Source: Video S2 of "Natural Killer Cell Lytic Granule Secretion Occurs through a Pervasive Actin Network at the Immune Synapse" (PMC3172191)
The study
The authors use several kinds of high-resolution microscopy to examine filamentous actin at the immunological synapse, the contact an NK cell makes with its target, and how lytic granules, which carry the toxic contents, relate to it.

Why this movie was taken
To follow granules and actin together in a live cell. Cells of the human NK-92 line expressing GFP-actin (green) were loaded with LysoTracker Red, a dye for acidic compartments used here to mark lytic granules (red). There is no target cell: the cell is activated on glass coated with antibodies to NKp30 and CD18, at 37°C. Two-colour TIRF microscopy shows only about the first 100 nm next to the glass, so the view is face-on to the contact. Single merged panel, 1 frame per minute; the printed clock (h:min:s) runs from about 3 to 59 min. The caption says the movie starts 2 min after activation, so the clock's exact zero is unsure. No scale bar is visible.

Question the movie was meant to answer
Where do lytic granules appear at the contact relative to the actin signal, over about an hour of activation?

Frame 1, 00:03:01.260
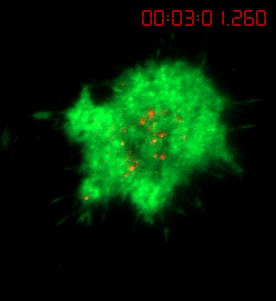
An NK cell kills by pressing a synapse onto its target, moving lytic granules along microtubules to that contact, and fusing them with the membrane to release perforin and granzymes. The granules must first get past the cortical actin under the membrane. The classic picture has a peripheral actin ring around a cleared centre; this experiment asks whether granules reach the membrane only where actin is absent, or within an actin meshwork. Here antibodies stand in for the target: anti-NKp30 engages an activating receptor, and anti-CD18 engages the β2 integrin chain, including that of LFA-1, which provides adhesion.

By 3 min the cell has already attached and spread, with actin-rich lobes and thin, filopodium-like or retraction fibres reaching past an irregular margin. GFP-actin is strongest in the outer contact and weaker in the centre, but the centre is not empty. More than a dozen bright LysoTracker-positive compartments, probably lytic granules, with about thirty fainter ones around them, already lie within roughly 100 nm of the glass. Most sit in this actin-poorer centre, several overlapping actin signal, and one lies out in a peripheral lobe. So many granules are near the membrane early, though proximity does not show fusion. Dim GFP-actin could mean sparser filaments or membrane lifted off the glass, and GFP-actin also includes monomer.

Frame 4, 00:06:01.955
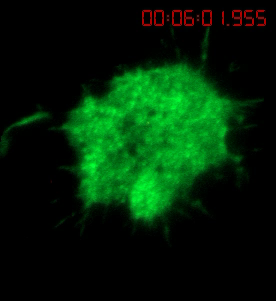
The LysoTracker-marked granules disappear from the membrane zone while actin becomes more even across the contact. From several dozen bright and faint compartments, the population falls by almost half by 4 min, to about ten by 5 min and to a single faint speck at 6 min. Focus is softer at 4 and 5 min, but the actin mesh is sharp again at 6 min and the compartments are still missing, so the loss is real. In other NK-cell work, granules converge on the microtubule-organizing centre soon after activation (PMC9088006), so these may have been drawn deeper, beyond the evanescent field. Fusion or loss of acidity would also erase the dye signal. In the study's companion movie of an NK-92 cell carrying a pH-sensitive LAMP1 reporter, the dye-marked population drops just as steeply by 5 min without a burst of reporter signal, which favours withdrawal over mass fusion.

Meanwhile the contact grows only about 5%, but the notches between lobes become shallower and its margin smoother. Central GFP-actin holds its level while most of the outer contact dims, so the centre and edge become nearly equal, and the dim centre resolves into a mottled network with a few small, actin-poor gaps. In other NK-92 cells on the same antibodies, the spreading lamellipodium likewise gives way within minutes to a mesh across the whole contact (PMC5835143). The contact shows no large central clearing, and granules are not gathering at the gaps that remain.

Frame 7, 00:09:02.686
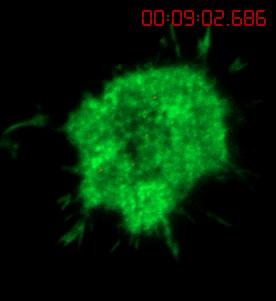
Small LysoTracker-marked compartments return to the membrane zone, and they do so within an actin network, not in a cleared centre. One or two specks are visible through 8 min, then about ten at 9 min, scattered over the central contact. Most lie in actin-dimmer parts of the mesh or on its strands; the largest gap holds no obvious granule, and one of the brighter compartments sits toward the flank, near dense actin. Granules are probably moving in from deeper cytoplasm, although softer focus at 7 and 8 min makes the timing uncertain and could have hidden faint ones. Their return makes bleaching alone a poor explanation for the earlier loss.

GFP-actin is again weaker centrally and clumped into a coarser mesh, suggesting that the network is being remodelled, not steadily filled in. One actin-rich lobe extends modestly outward and thin processes persist around the margin, while the overall footprint barely grows.

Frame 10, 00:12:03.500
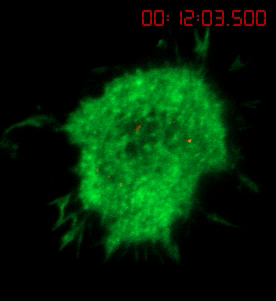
Acidic compartments, probably lytic granules, keep entering and leaving the membrane zone instead of steadily accumulating there. Only a few faint ones show at 10 min, partly because focus is softer. Several larger ones then appear in the central, actin-dimmer mesh at 11 min. By 12 min these have given way to an elongated cluster there, a bright compartment on the opposite flank from a string of three, and a few faint specks. The bright one overlaps GFP-actin of moderate intensity, so closeness to the glass does not seem to require a large clearing. The biggest persistent gap has a compartment at its edge at 11 min but none inside at 12. One frame per minute cannot separate sideways travel from fresh arrivals, nor withdrawal from fusion.

The actin mesh still covers the centre, with small gaps. Meanwhile one actin-rich lobe widens and advances, partly filling the notch beside it, probably through branched actin assembly; thin processes project from its new margin.

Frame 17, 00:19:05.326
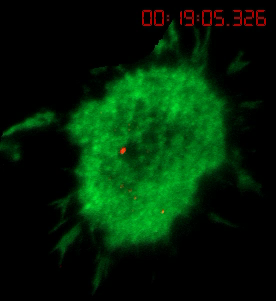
One acidic compartment, probably a lytic granule or a tight cluster of them, now stays at the membrane while the others keep turning over. At 13 min the brightest compartment still lies near the site of the earlier elongated cluster, with nothing comparable at the largest actin-poor gap; by 14 min a larger, brighter one sits at that gap's edge, either by sideways travel or by arrival from deeper cytoplasm. It has hardly moved by 19 min. That stability suggests tethering, perhaps to the bordering actin mesh or a docking site. It has kept its LysoTracker signal, so it shows no sign of complete emptying. The preference for a gap's border is stronger than earlier frames suggested, but it rests on one compartment. The gap itself has kept the same place since the first minutes, so it may be a fixed spot where the membrane stands off the glass, which would hide granules as well as actin.

Smaller compartments change from minute to minute. By 19 min a loose string lies in the mesh and another sits in moderately dense actin near the margin, so proximity still does not require a large clearing. Central GFP-actin becomes broadly dimmer relative to the edge, through network thinning or slight membrane lift, yet strands remain. The footprint barely changes while its peripheral processes remodel.

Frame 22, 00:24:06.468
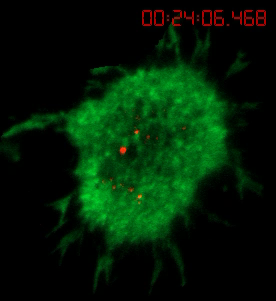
Acidic compartments, probably lytic granules, now build up at the membrane as central actin thins, and a second one becomes long-lived. The compartment at the border of the largest actin-poor gap has held its place for about ten minutes and looks somewhat larger and brighter by 24 min, either because it sits closer to the glass or because another has joined it. Nearby, another has kept nearly the same position since 21 min, at a site already visited at 13 min, so tethering no longer rests on one example.

Elsewhere turnover continues. A pair toward the flank nearly vanishes at 21 min, a bright cluster occupies that site at 22 to 23 min, and by 24 min a loose string lies there, where the dim central mesh meets denser actin. Dispersal of the cluster or new arrivals could explain this.

GFP-actin becomes more coarsely mottled, and the zone that is clearly dimmer than the edge roughly doubles in area between 19 and 24 min, with small gaps between surviving strands. Membrane lift alone would carry granules away from the glass too, so their rising number favours real thinning of the mesh. They still gather without a complete clearing. Two thin processes beyond the margin, present earlier but out of sight at 19 min, return in the same places by 20 min and persist, probably by settling back onto the glass.

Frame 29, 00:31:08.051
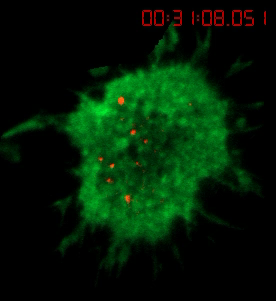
The longest-tethered acidic compartment, probably a lytic granule or cluster, leaves the membrane zone, so docking here is long-lived but reversible or terminal. It shrinks and dims at 25 to 26 min, brightens again at 27 while shifting slightly onto the actin strand beside the gap, is only a faint speck at 28 and is gone by 29. Dimming, recovery and a small move before the loss suggest loosening and changing depth, hence undocking or withdrawal, though fusion within an unsampled minute would look the same. The gap itself persists, empty. The second tethered compartment's site stays occupied, with fluctuating brightness.

By 29 min another large compartment sits near a small side lobe, on the far side of the contact from the lobe that advanced earlier, and stays there to 31 min, growing brighter. It could be a new arrival or the lost one relocated. It overlaps moderately strong GFP-actin, which weakens the earlier gap-border preference. On the other side of the gap, a diffuse cluster at 26 min becomes an elongated group, then separate compartments by 31, when total LysoTracker signal at the membrane is the highest since the first minute of the movie.

Central actin remains a thin, coarse mesh, while some peripheral processes fade or shorten.

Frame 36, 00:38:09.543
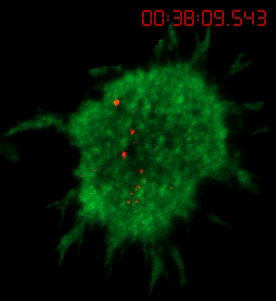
Two acidic compartments, probably lytic granules, stay tethered within the actin network while others continue to come and go. The one near the small side lobe has stayed for about nine minutes, with slight outward drift and shrinkage by 38 min; the other site has been occupied since 21 min. Their persistence amid loss of neighbours favours local retention over cell-wide focus shifts.

The flank cluster instead breaks up. One member brightens at 32 min, but only faint specks remain there by 33. A faint compartment then lies beside the largest actin-poor gap, perhaps after sideways travel. That border is vacant at 36 min and holds a bright compartment at 37 to 38, so the site can be reused, possibly because its bordering actin favours docking. The gap itself still holds none.

Farther from the gap, a cluster at 36 min becomes a string. Central GFP-actin reaches its dimmest relative to the edge at 33 min, but remains a fine, uneven mesh without complete clearing. Processes at the margin that advanced earlier are faint at 31 min and return in the same places by 32, so they probably settle back onto the glass, and they persist.

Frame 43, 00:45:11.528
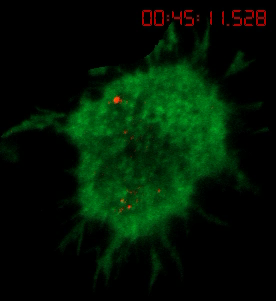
One acidic compartment, probably a lytic granule or tight cluster, stays firmly established at the membrane as its neighbours turn over. The compartment near the small side lobe has held its site for about 16 minutes. Its shrinkage at 38 min proves temporary: by 45 min it is larger and brighter, with faint specks beside it since 43, suggesting closer apposition or clustering with new arrivals. It still overlaps moderately dense GFP-actin.

The site occupied since 21 min changes hands or hops: its compartment is bright at 39 min, but at 40 a dimmer one sits a few granule-widths to the side while the other resident stays put. This new position then flickers and is faint by 45. Continuous occupancy therefore need not mean one granule. The border of the largest gap empties by 39 min, is faintly occupied at 40, holds a bright compartment at 42 and is empty again by 43, so visits there keep recurring without lasting. Farther from the lobe, compartments regroup near denser actin. One stays put from about 40 min, a likely further tether, while a cluster at 44 min is scattered by 45.

Central GFP-actin stays dim over a slightly broader area than at 38 min, through thinning or slight membrane lift, yet strands remain. Residence therefore does not track actin loss: the most stable compartment lies outside the dimmest zone.

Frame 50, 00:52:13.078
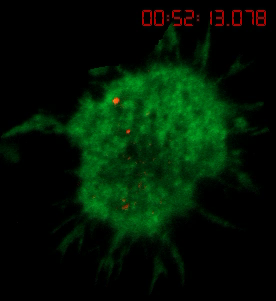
Acidic compartments, probably lytic granules, keep two sites occupied for long periods while another long-resident one is abruptly lost. The compartment near the small side lobe has now stayed for about 23 minutes, still bright and still over moderately dense GFP-actin. The one that was faint at 45 min brightens at once, dims at 49 and recovers by 52 in nearly the same place, so its flicker probably reflects small changes in depth rather than departure.

Across the central zone, the compartment that had stayed put since about 40 min brightens by 46, holds its position through 49 and is missing at 50. Its neighbours near the glass persist, arguing against a focus change; fusion or quick withdrawal both fit. The border of the largest actin-poor gap is briefly occupied at 46 and again at 51 min, so visits there recur without lasting retention.

By 52 min GFP-actin partly recovers relative to the edge around the dim centre as brighter strands enclosing small gaps, suggesting the earlier dimming was reversible remodelling or membrane lift.

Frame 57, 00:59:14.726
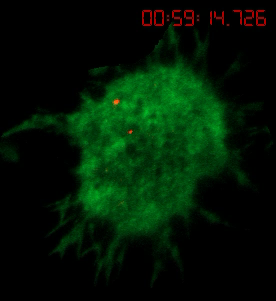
The acidic compartments, probably lytic granules, end the hour as two retained residents, while the transient population leaves the membrane zone. The resident near the small side lobe has now stayed about 30 minutes over moderately dense GFP-actin. The other, at a site occupied since 21 min apart from the small jump at 40, drifts only slightly and lies beside a small gap in the mesh. The flank cluster shrinks to faint specks by 53 to 55 min. One compartment is present in the dim central mesh at 57 min but missing at 58, and few specks remain at 59. Because both residents stay bright, neither general bleaching nor a focus shift explains this well. Withdrawal, a smaller supply of arriving granules, or fusion could.

The transients dwindle as central GFP-actin recovers further toward the level of the edge, the reverse of the trend when they built up. A denser mesh may admit fewer granules, though one cell cannot show cause. Central GFP-actin looks smooth at 58 min, probably from softer focus, then resolves at 59 as strands around small gaps. The largest gap remains empty and in the place it has held throughout. Processes at the margin that advanced early lengthen or settle onto the glass.

Over the hour, granules reach and stay at the membrane within an actin mesh that thins but never clears; secretion itself is not shown.

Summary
An NK cell kills by bringing lytic granules to its synapse and fusing them with the membrane there, so granules must first pass the cortical actin. Here antibodies to NKp30 and CD18 replace the target. By 3 min the cell has spread, and more than a dozen bright and about thirty fainter LysoTracker-marked compartments, probably lytic granules, lie near the membrane, mostly in an actin-poorer centre. They almost vanish by 6 min as GFP-actin evens out across the contact, then return by 9 min within a mottled mesh. From then on, most come and go between one-minute frames while a few are retained. One stays beside the largest actin-poor gap from 14 min until it fades at 25 to 28 min. A second site is occupied from 21 min to the end, with a small jump at 40 that may mean a change of granule, and a third, near a small side lobe, from 29 min. Central actin thins relative to the edge from 9 min: the ratio falls from about 1 at 6 min to about 0.65 between 24 and 41 min, then recovers to about 0.85 by 53, with strands persisting throughout. Transient compartments follow the opposite course, most abundant around 24 to 31 min and dwindling after 53. The footprint grows by nearly a fifth by 17 min, mainly at one advancing margin, then changes little while peripheral processes remodel.

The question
The movie answers this partly. Compartments appear mainly in the central contact, where GFP-actin is dimmer but still present as a mesh, and also nearer the margin over denser actin. They need no complete clearing: the 12, 24 and 45 min frames show them on strands, at gap borders or over moderate actin. They are most numerous while the central mesh is thinnest, a correlation in one cell; membrane lift alone would not bring more granules into view. After the first minutes the largest gap never clearly held one, although its border was used repeatedly (14 to 28, 37 to 38, 40, 42, 46 and 51 min). That gap kept the same place all hour, so it may be a spot where the membrane stands off the glass and granules would be hidden. The 45 and 59 min frames show the brightest long-lived compartment outside the dimmest zone. Diffraction-limited TIRF cannot show whether granules sit in sub-resolution openings between filaments; STED of NK-92 cells elsewhere saw such clearances before granules arrived (PMC5835143). Granule identity is inferred from acidity, secretion is not shown, and this is one cell: a companion GFP-actin cell shows small gaps but much less central dimming.

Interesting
1. Compartments nearly disappear at 4 to 6 min, then return. This could be an early withdrawal toward the microtubule-organizing centre before delivery, or displacement by the maturing mesh. The loss is clear and bleaching alone is unlikely. A companion cell carrying a pH-sensitive LAMP1 reporter shows the same early drop and return without a burst of reporter signal, so mass fusion is unlikely too. Volumetric imaging of granules with a centrosome marker, with and without dynein inhibition, would test it.

2. A few sites hold a compartment for about 10 to 38 minutes while neighbours turn over, and one gap border is revisited. This could mean local docking or tethering sites. I am fairly confident of the retention, less so that each site holds the same granule throughout, since one site's occupant shifts abruptly at 40 min. Faster tracking, photoconvertible granule labels and loss of Munc13-4, Rab27a or myosin IIA would test it.

3. Some bright compartments vanish within a minute (one between 49 and 50 min, another between 57 and 58) while residents stay bright. Fusion or withdrawal would both fit. In the companion reporter movies the dye of one fusing granule drains over about four minutes and that of another mostly within one, while reporter signals are far fewer than dye-marked compartments, so many losses are probably not fusion. Imaging the pH-sensitive reporter with LysoTracker and actin in one cell, several times per second, would separate them: fusion should give a flash at the membrane.

